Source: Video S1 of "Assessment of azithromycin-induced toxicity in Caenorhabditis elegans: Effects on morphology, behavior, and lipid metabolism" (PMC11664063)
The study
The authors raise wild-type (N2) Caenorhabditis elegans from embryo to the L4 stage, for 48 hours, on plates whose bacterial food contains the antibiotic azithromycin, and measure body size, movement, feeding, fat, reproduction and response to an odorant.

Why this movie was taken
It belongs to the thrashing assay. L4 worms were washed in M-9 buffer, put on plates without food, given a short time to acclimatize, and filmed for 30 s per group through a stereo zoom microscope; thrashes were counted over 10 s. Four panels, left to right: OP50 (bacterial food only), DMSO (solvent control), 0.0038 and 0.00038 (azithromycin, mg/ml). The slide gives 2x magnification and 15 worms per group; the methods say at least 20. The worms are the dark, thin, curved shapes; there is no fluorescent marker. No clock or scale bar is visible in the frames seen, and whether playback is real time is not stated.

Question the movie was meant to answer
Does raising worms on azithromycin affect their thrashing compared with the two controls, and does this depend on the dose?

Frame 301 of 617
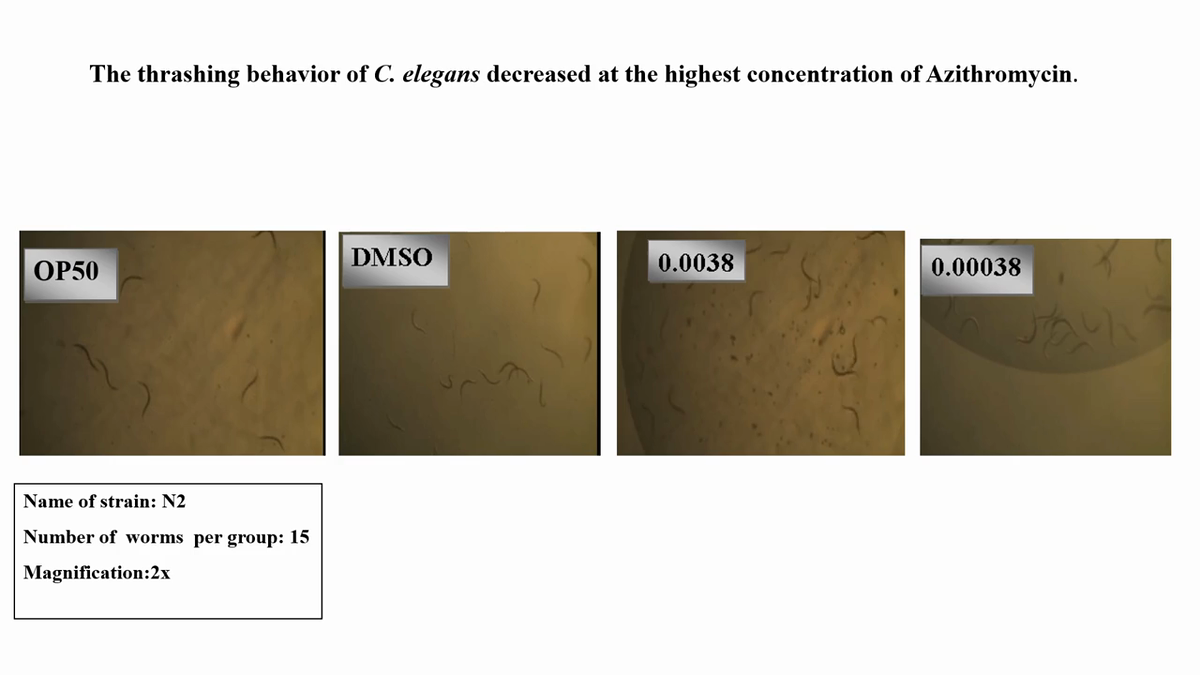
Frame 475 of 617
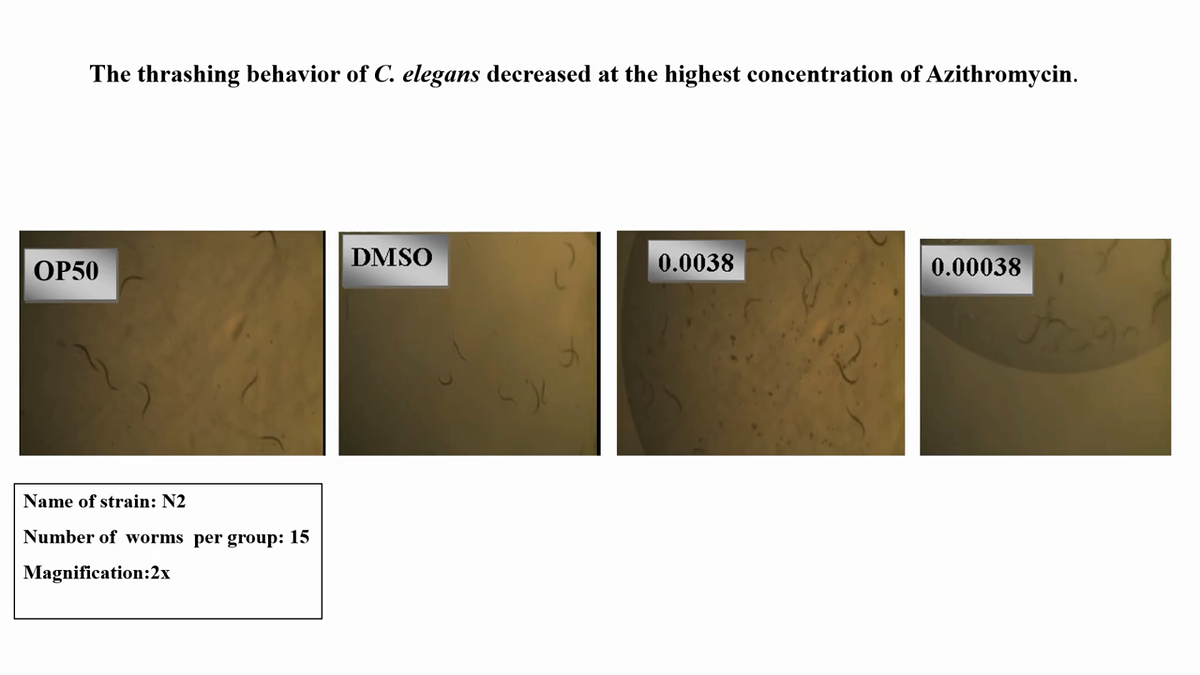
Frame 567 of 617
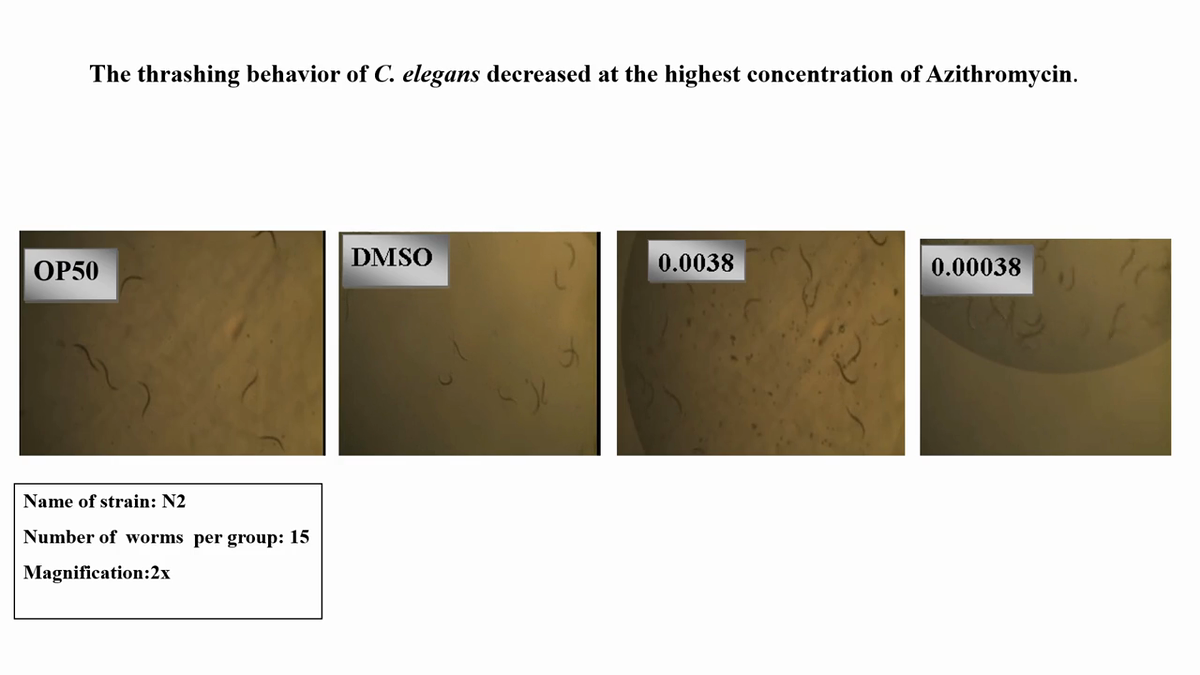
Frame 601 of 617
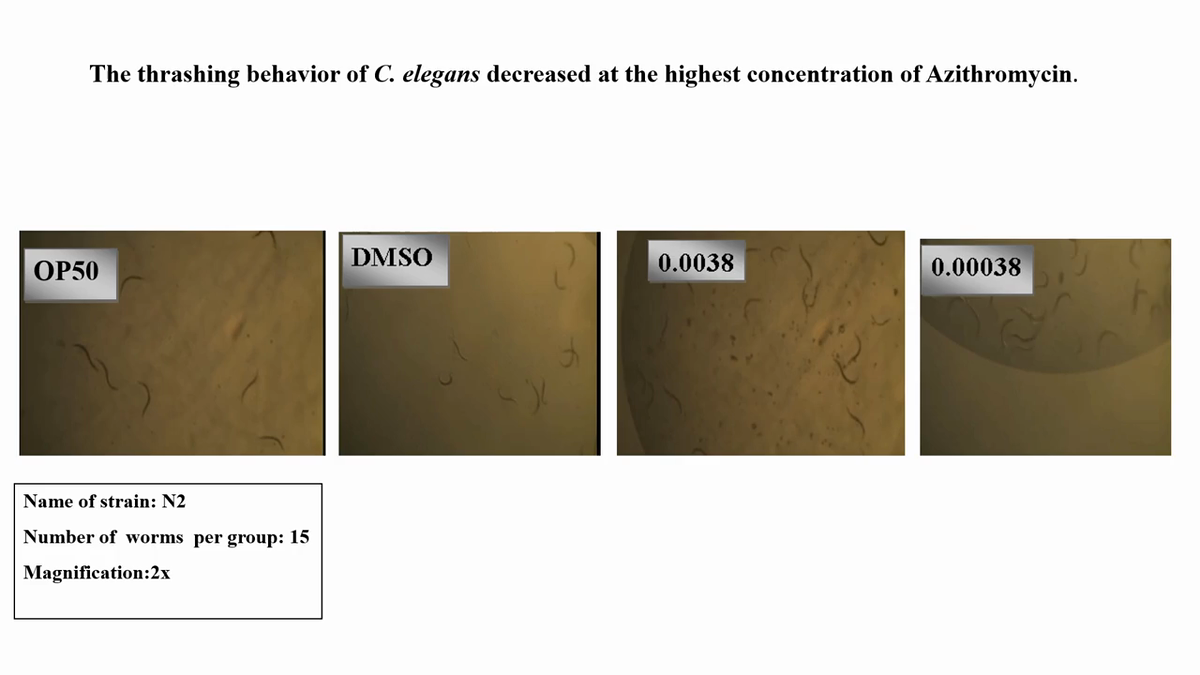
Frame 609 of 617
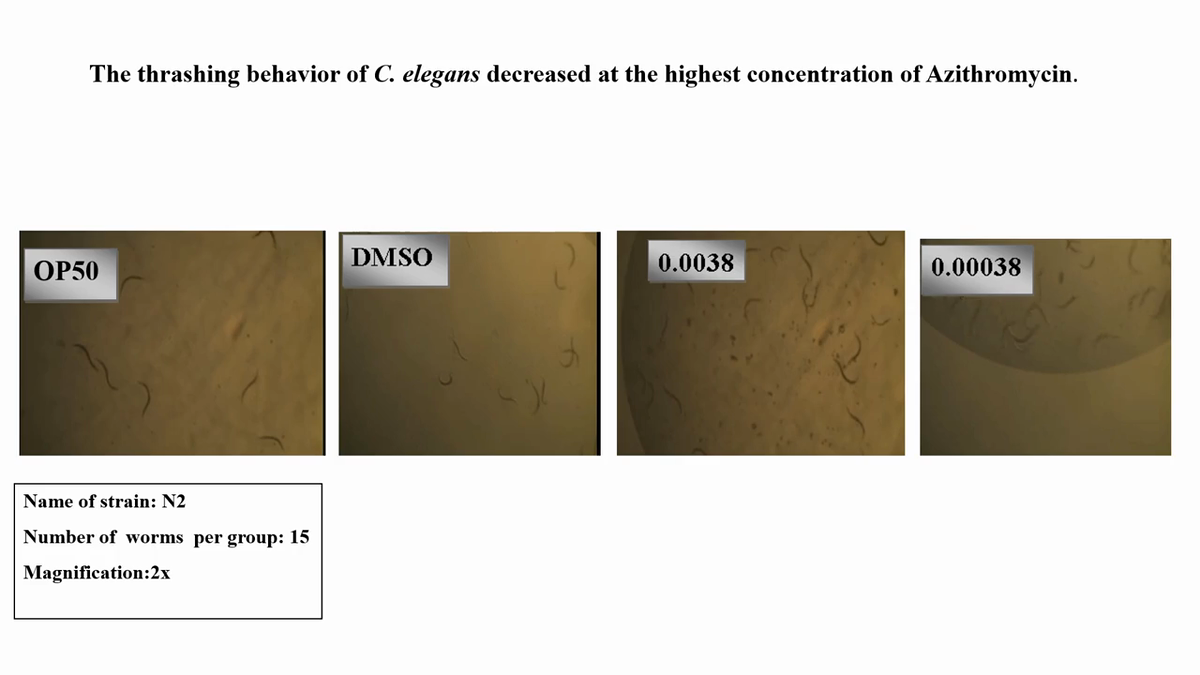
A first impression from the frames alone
Low-dose worms beat about a fifth faster than both controls, so the frequency order is not a simple dose-dependent decline. Seen in frames: group postures repeat about every 12 frames here, against about 15 in OP50 and DMSO and 16 at 0.0038 mg/ml. A small worm beside the dark body alternates arch and cup at about the same 10 to 12 frames, so this is a real change of the contracting side. Twelve frames lies at the fast edge of the single-worm OP50 range (about 12 to 18), so the whole group sits where only the fastest controls do. The slide title mentions only a decrease at the top dose. Inference: mild stimulation, altered bacterial food, temperature, agitation soon after transfer, edge contact, or a different clip speed. With one clip per group, a drug cause is weakly supported.

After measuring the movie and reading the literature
Low-dose clip shows faster worm thrashing, cause unknown
In the one video clip of worms raised on the lower antibiotic dose, the worms beat about a quarter more often per video frame than in the one clip of each control, but the paper's own counts show no such increase and the video cannot tell a drug effect from a difference in recording or handling.

What is not shown comes first. Whether the low-dose animals truly beat faster, and why, needs the original frame rates and replicate drops. Neither is available, so the cause is untested.

What is seen: a swimming worm bends to one side and back, so its posture repeats once per beat. I measured how many video frames pass before postures repeat while each panel plays. In the single low-dose clip (0.00038 mg/ml), 8 of 8 moving regions repeat in under 12.5 frames, against 0 of 12 in OP50, 2 of 8 in DMSO and 0 of 10 at the high dose. Regions are not separate worms. Whole-panel periods are 11.0-11.6 frames against about 14-15 in controls. The low-dose value holds through the clip and when any quarter of the field is removed, and the measure recovers an artificial 1.3x speed-up. By eye the beats are whole cycles. The frequency excess is about 25-33% per frame.

Some measurements pull the other way. A smaller-tile method put only 4 of 6 low-dose blocks under 12 frames, with an interval overlapping DMSO. A cruder spectral average gave DMSO and low dose the same value. One DMSO worm beats every 12-14 frames.

The paper plots the same quantity. Fig. 2a gives about 20.4 thrashes per 10 s at low dose against 20.8 in DMSO, not significant, with a fall only at the high dose. Body bends and body length at low dose are also unchanged, and feeding is reduced. Clip and figure disagree, and the figure rests on more worms.

Two ordinary causes lead. First, clip timing: the slide combines separately recorded clips without a clock. A shift shared by every region fits a common speed factor, and clips in Video S2 refresh unequally. But there the low-dose clip refreshes slowest, the Video S1 estimate is unresolved, and its cadence spectra show nothing distinct. Second, handling: low-dose worms are crowded in a bounded drop, partly out of focus, with no drop edge seen in the controls. Worms beat faster as resistance falls; PMC9637769 shows this for viscosity. Depth was not measured.

The nearest outside result is a meta-analysis of mild stress raising bending frequency by 28.9% (PMC7041774), not an antibiotic study of this kind. What remains new is only a clip that does not match its own figure. I label it an artefact as the best inference, in the sense of a single-clip recording or handling difference, not a demonstrated one.

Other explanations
1. Mild stimulation by low-dose azithromycin or altered bacterial food, about 10%. For: consistent across the clip and field (8 of 8 regions). Against: one clip; Fig. 2a about 20.4 against 20.8 thrashes per 10 s in DMSO, ns, at least 20 worms; body bends ns; feeding reduced at low dose. Untested: replicates, dose series.

2. Smaller or younger worms, or a chance set of fast animals, about 12%. For: single DMSO regions reach 9.0-9.6 frames and one DMSO worm 12-14; intervals overlap. Against: paper body length ns at low dose. Worm size in this movie could not be measured.

3. Measurement error (half cycles, crossing worms), about 3%. For: the spectral centroid shows no difference from DMSO. Against: whole cycles by eye, working 1.3x control and leave-quarter-out stability.

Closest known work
PMC11664063 (source, opened): same assay and doses; reports low dose not different from DMSO, unlike this clip. What is left as new is only the mismatch between this one clip and Fig. 2a.
PMC7041774 (passages opened): meta-analysis in which mild stress raises C. elegans bending frequency by 28.9% and pumping by 7.0%. Same direction as rival 1; differs in that it is about hormesis in general, no antibiotic passage was found by the search words, and here the paper reports reduced pumping.
PMC9637769 (passages opened): undulation frequency rises on moving to lower viscosity; tests viscosity, not drop depth.
PMC2729753 (passages opened): thrashing rate from similarity between frames, the same principle as my measure.
PMC10939432 (passages opened): swimming through larval stages; gave no usable stage-frequency comparison.
Searches on azithromycin, macrolides and locomotion returned no report of faster thrashing at low dose.

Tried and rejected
Even frames: the viewer returns only odd frames, so repeated source frames in Video S1 cannot be counted. Frame-difference spectra as a clock: no clean cadence, no support for a distinct low-dose clip rate. Two-component step model: not supported over one component, so not used as proof. Worm length segmentation: merged with the drop edge, discarded. Half-cycle counting: rejected by eye.

